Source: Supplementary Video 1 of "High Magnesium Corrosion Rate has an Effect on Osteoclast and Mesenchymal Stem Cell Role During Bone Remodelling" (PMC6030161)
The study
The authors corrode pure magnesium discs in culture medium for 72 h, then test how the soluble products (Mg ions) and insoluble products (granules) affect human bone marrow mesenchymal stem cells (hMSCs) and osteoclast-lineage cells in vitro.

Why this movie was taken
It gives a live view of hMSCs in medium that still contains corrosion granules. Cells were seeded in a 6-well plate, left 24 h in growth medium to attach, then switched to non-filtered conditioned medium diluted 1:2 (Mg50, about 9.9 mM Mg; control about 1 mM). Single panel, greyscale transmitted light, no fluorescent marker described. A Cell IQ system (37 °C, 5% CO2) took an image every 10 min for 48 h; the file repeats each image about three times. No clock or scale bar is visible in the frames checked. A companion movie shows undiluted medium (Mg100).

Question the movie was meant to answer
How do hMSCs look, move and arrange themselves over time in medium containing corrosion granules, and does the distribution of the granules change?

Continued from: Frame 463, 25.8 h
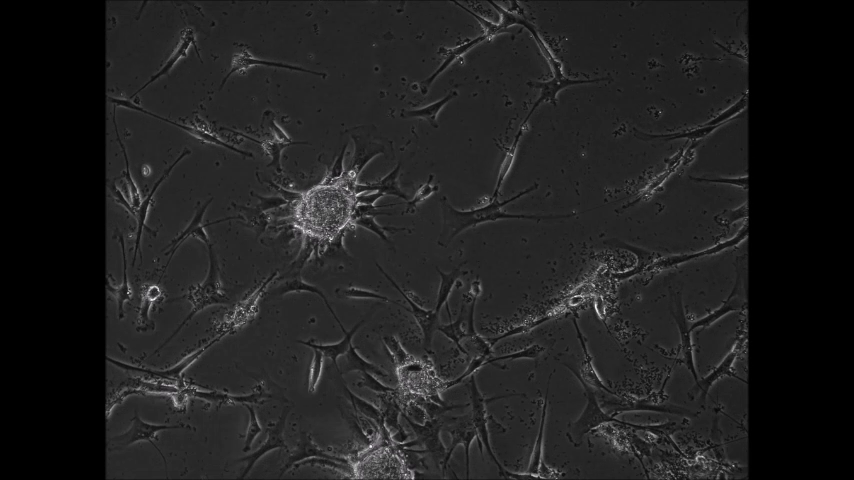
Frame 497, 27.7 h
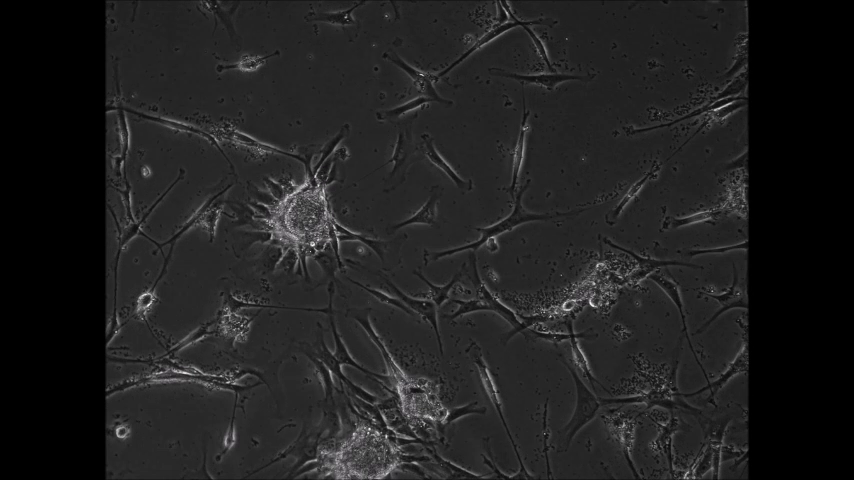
Heaps are responding to which anchors hold, with gathering and loosening side by side. The central patch loses its long right-hand arm by 26.5 h, and its taut band becomes a shorter, broader, looser granule field, as expected when tension along one axis is released.

The compact clump loses most processes on its right flank, which becomes smooth by 26.5–26.8 h, then shifts left as its remaining fringe pulls. A process above it becomes a slender spindle by 27.1 h, keeps a straight link to the clump until 27.4 h and stands free by 27.7 h, probably another departing cell. Meanwhile, the upper-left spindle reaches its margin by 27.7 h, renewing a contact.

The long granule-carrying spindle gathers its load into a small heap by 26.8 h. A granule-poor neighbour overlaps that end and straightens into a taut cable by 27.4 h, so contraction probably involves both cells.

Near the top, a cell stays round from 26.5 to 27.2 h, is a touching pair at 27.4 h and leaves two elongated bodies side by side at 27.5 h. This is probably another division, though the edge of view cuts off part of it.

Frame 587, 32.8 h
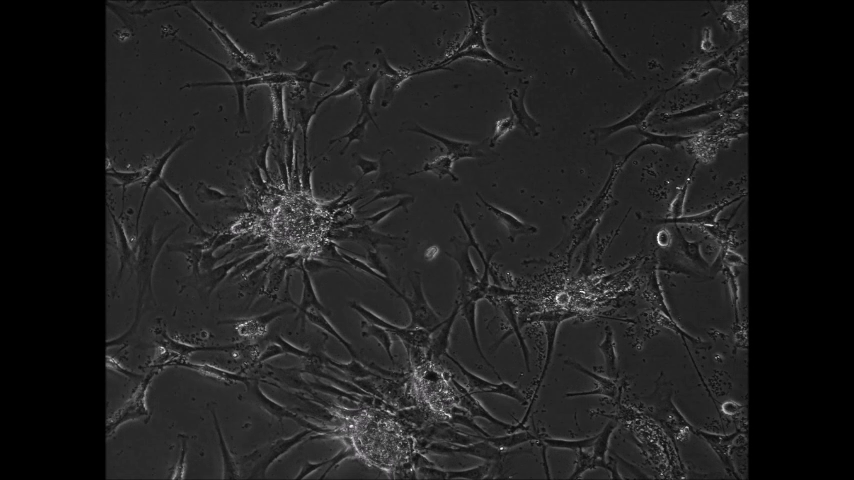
Outward traction is now drawing cells from the heaps into aligned arrays, while their cores stay cohesive. The compact clump turns its short fringe into a broad corona of radial spindles, clearest from 31.1 h, and by 32.8 h a parallel bundle ties it to cells above. Its outer cells probably crawl outward, aligned by tension, while cell–cell adhesion holds the granule-rich core.

The small left-hand granule heap gains a taut, granule-bearing strand to the clump by 30.3 h, loses it by 31.1 h, then recompacts, so little cargo moves. Between this network and the lower heaps, granule-poor cells close the gap as near-parallel spindles. Division contributes: beside the small heap a cell rounds by 31.1 h, is a pair at 31.4 h and has respread by 31.8 h. The central patch flattens and extends granule-lined cells toward the right-hand field after 30.3 h, again spreading cargo.

A body left of the clump, round since about 18.7 h, is drawn along a neighbour's process to the clump's edge by 28.5 h, so cells move failed or resting neighbours as they move granules. A second cell rounds against it by 30.8 h and apparently divides by 30.9 h, giving three bright bodies that merge into a spread fringe by 31.8 h.

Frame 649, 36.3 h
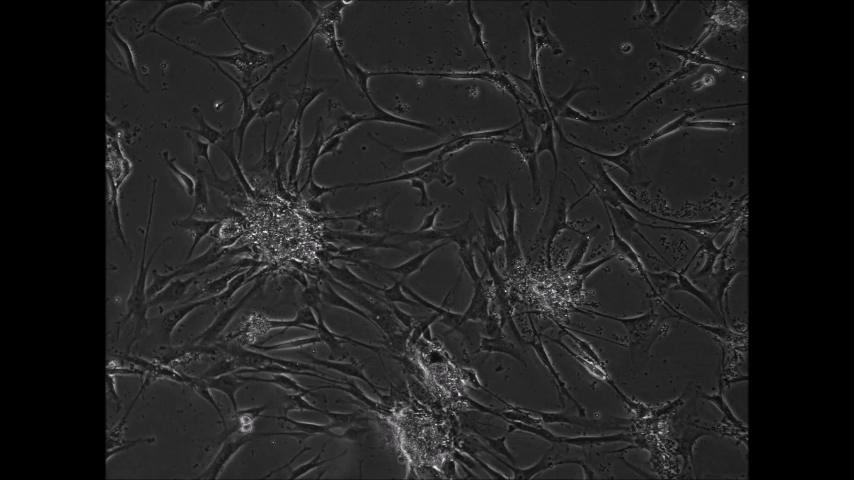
The stem cells are dividing more often as they migrate, and they are turning the heaps into hubs of one connected network. At the left edge a single rounded cell at 34.1 h becomes two-lobed at 34.2 h and a touching pair by 34.5 h, and both halves have flattened by about 35.3 h: mitotic rounding, cytokinesis and respreading in roughly an hour. Similar pairs near the top at 35.1 h soon give way to elongated cells, and another pair appears at lower left at 36.3 h. Chromosomes are not visible, so this stays an inference from shape, but division is now a better explanation for some earlier rounding than stress.

The compact clump's lower corona becomes a bundle of parallel spindles reaching the lower heaps by 34.5–35.1 h, while its upper bundle splays apart, so traction is redistributed. The central patch shortens from a streaked band into a rounder core with radial spindles, mainly from 34.5 h, gathering granules again as pull is probably shared among more directions. The two lower heaps crowd together by 34.0 h, probably drawn by shared cells, yet stay distinct.

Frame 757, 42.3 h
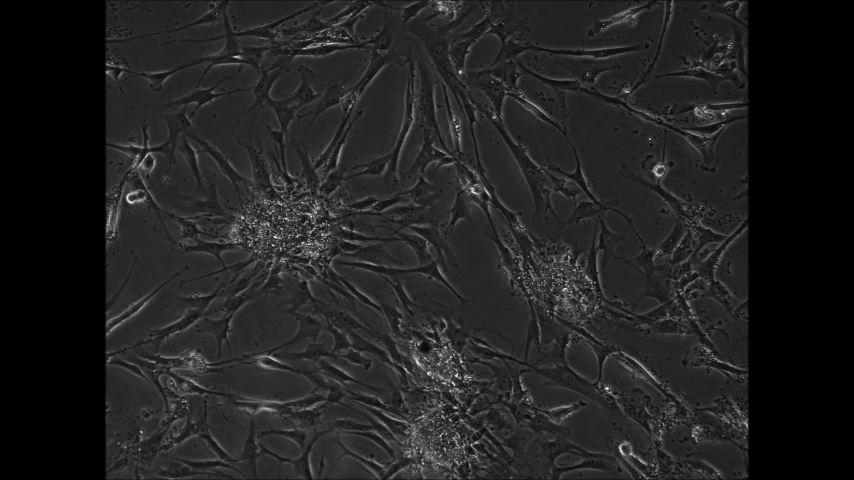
Proliferation continues across the network while cells redistribute their pull. At least eight touching pairs form between 36.3 and 42.3 h, including at the compact clump's edge at 38.3 h, and their daughters can be followed. Below the clump a cell rounds by 40.5 h, is a pair at 41.0 h, and its halves are parallel elongated bodies by 41.5 h. On the cable above the central patch, two neighbouring cells round at 41.5–41.6 h and both have split by 42.0 h. Rounding here is therefore mostly mitotic, but without a control it cannot be credited to Mg²⁺. One bright body on the right is an exception, since it never respreads.

Above the heaps, long spindles converge into a fan by 41.3–42.3 h. Granule-dense material already sits at the edge of view beside the fan's apex, so the cells are probably gathering on another partly hidden heap. The central patch becomes elongated along the cable toward that fan, while its bridge to the compact clump thins into a clearing.

The small left-hand granule heap travels left mostly after 39.3 h as spindles above it thin out, probably hauled by attached cells. The large heaps keep their cargo; the lowest loses its sharp rim by 41.3 h, suggesting spreading or a focus change.

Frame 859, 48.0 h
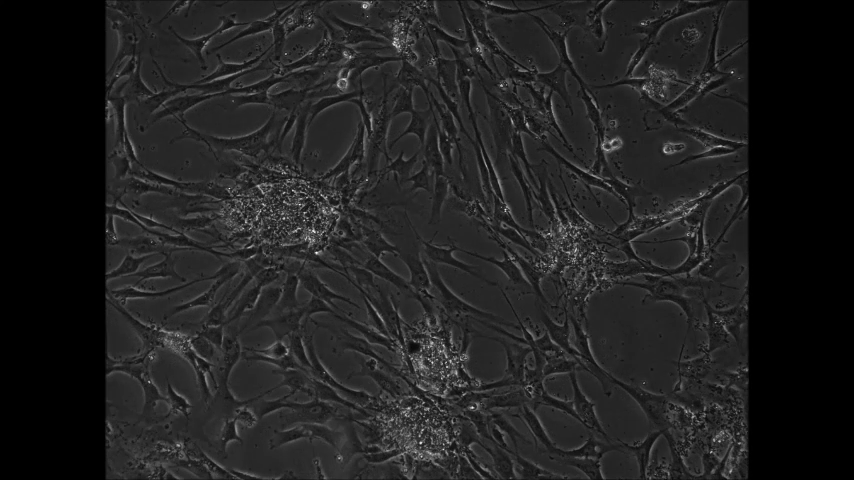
By the end of the recording, the stem cells have built a nearly continuous network that still holds its granules in discrete heaps. Only about 17% of the field is bare substrate. Spindles fill the gap between the compact clump and central patch, largely by 45.1 h, through migration, spreading and probably division. The clump elongates and its fringe becomes less radial, as expected if traction grows along one axis. The patch rounds, then gains a straight, granule-lined cable toward the right-hand field by 48.0 h, while a smooth-edged clearing opens below it, probably as contractile cells pull apart.

The granule heap at the upper fan comes further into view from 44.2 h, with the spindles running into it, so this hub too is built around cargo. Near the upper right, loose granules condense into another small heap by 48.0 h.

Paired bodies at 43.2 and 46.1 h are gone an hour later, and a cell near the right-hand side is round at 47.4 h and a touching pair by 47.7 h, so division continues to the end. One bright body beside it persists to 48.0 h, as it has since about 36 h, passed along by neighbours without respreading; arrest, detachment or death is more likely there.

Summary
Mesenchymal stem cells grip the substrate through adhesions and contract with actomyosin, dragging attached granules as they move. At 0.0 h granules form a patchy layer that hides most cells and leaves about 6% of the field bare. Within the first hours, contractile cells, probably lying beneath the debris, pull it into heaps; by 4.9 h dense clumps and granule-laden crawling cells stand in cleared areas, and by 6.7 h about 60% of the field is bare. From 5 to 14 h heaps compact, and cells round up, respread, and join or leave them, as tension shifts with each adhesion made or released. Gathering is reversible: the central patch scatters granules by 19.7 h and draws them into a band by 24.6 h. Complete divisions, with rounding, a touching pair and two spread daughters, are visible from 22.4 h and become frequent after 34 h. By 25.8–32.8 h the compact clump grows a corona of radial spindles around a cohesive core, suggesting outward traction balanced by cell–cell adhesion. By 48.0 h spindle-shaped cells form a nearly continuous network around discrete granule heaps, and bare substrate is down to about 17%.

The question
The movie answers this clearly for appearance and distribution, and partly for mechanism. Most visible cells stay attached, spread, motile and able to divide for 48 h, changing from scattered, debris-laden cells (4.9 h) to spindles, radial arrays (25.8 h) and a network (48.0 h); a few round bodies that never respread are the exceptions. Granules change from a widespread layer (0.0 h) to discrete heaps (4.9 h onward), which shift, merge and partly scatter but persist. Cells moving with cargo and processes delivering it (2.5–4.0 h) support active gathering. Settling or dissolution of free granules may add to the early clearing. Transmitted light cannot separate surface binding from uptake, and one field without a control cannot attribute this behaviour to granules or Mg²⁺; the undiluted-medium companion also loses most of its granule texture within about 7 h.

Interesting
First, granules pass between cells: a cluster shed by 4.4 h stays put, then jumps to another heap at 5.3–5.4 h while most loose granules away from it hold their places. Granules may therefore be surface-bound and exchangeable. I am moderately sure of the transfer, but not of the mechanism. Labelled granules with a membrane dye, confocal imaging, and blocking integrins or myosin II would test it.

Second, granule-poor cells leave granule-rich heaps (10.1–10.7 h, 20.5–21.7 h). Cells may drop cargo on departure, or load may determine who stays. Departure is fairly certain, selection is a guess. Mosaic nuclear labelling would follow cell origin and load.

Third, the compact clump rounds up early (4.9–12.8 h), then sends out radial cells (25.8–32.8 h) while cells elsewhere in the field are already dividing (from 22.4 h). Heaps could act as spheroid-like reservoirs that seed the network. Outgrowth is visible, but its share against division or immigration is unknown. Live nuclear tracking, EdU labelling and inert granules of similar size would separate these contributions.

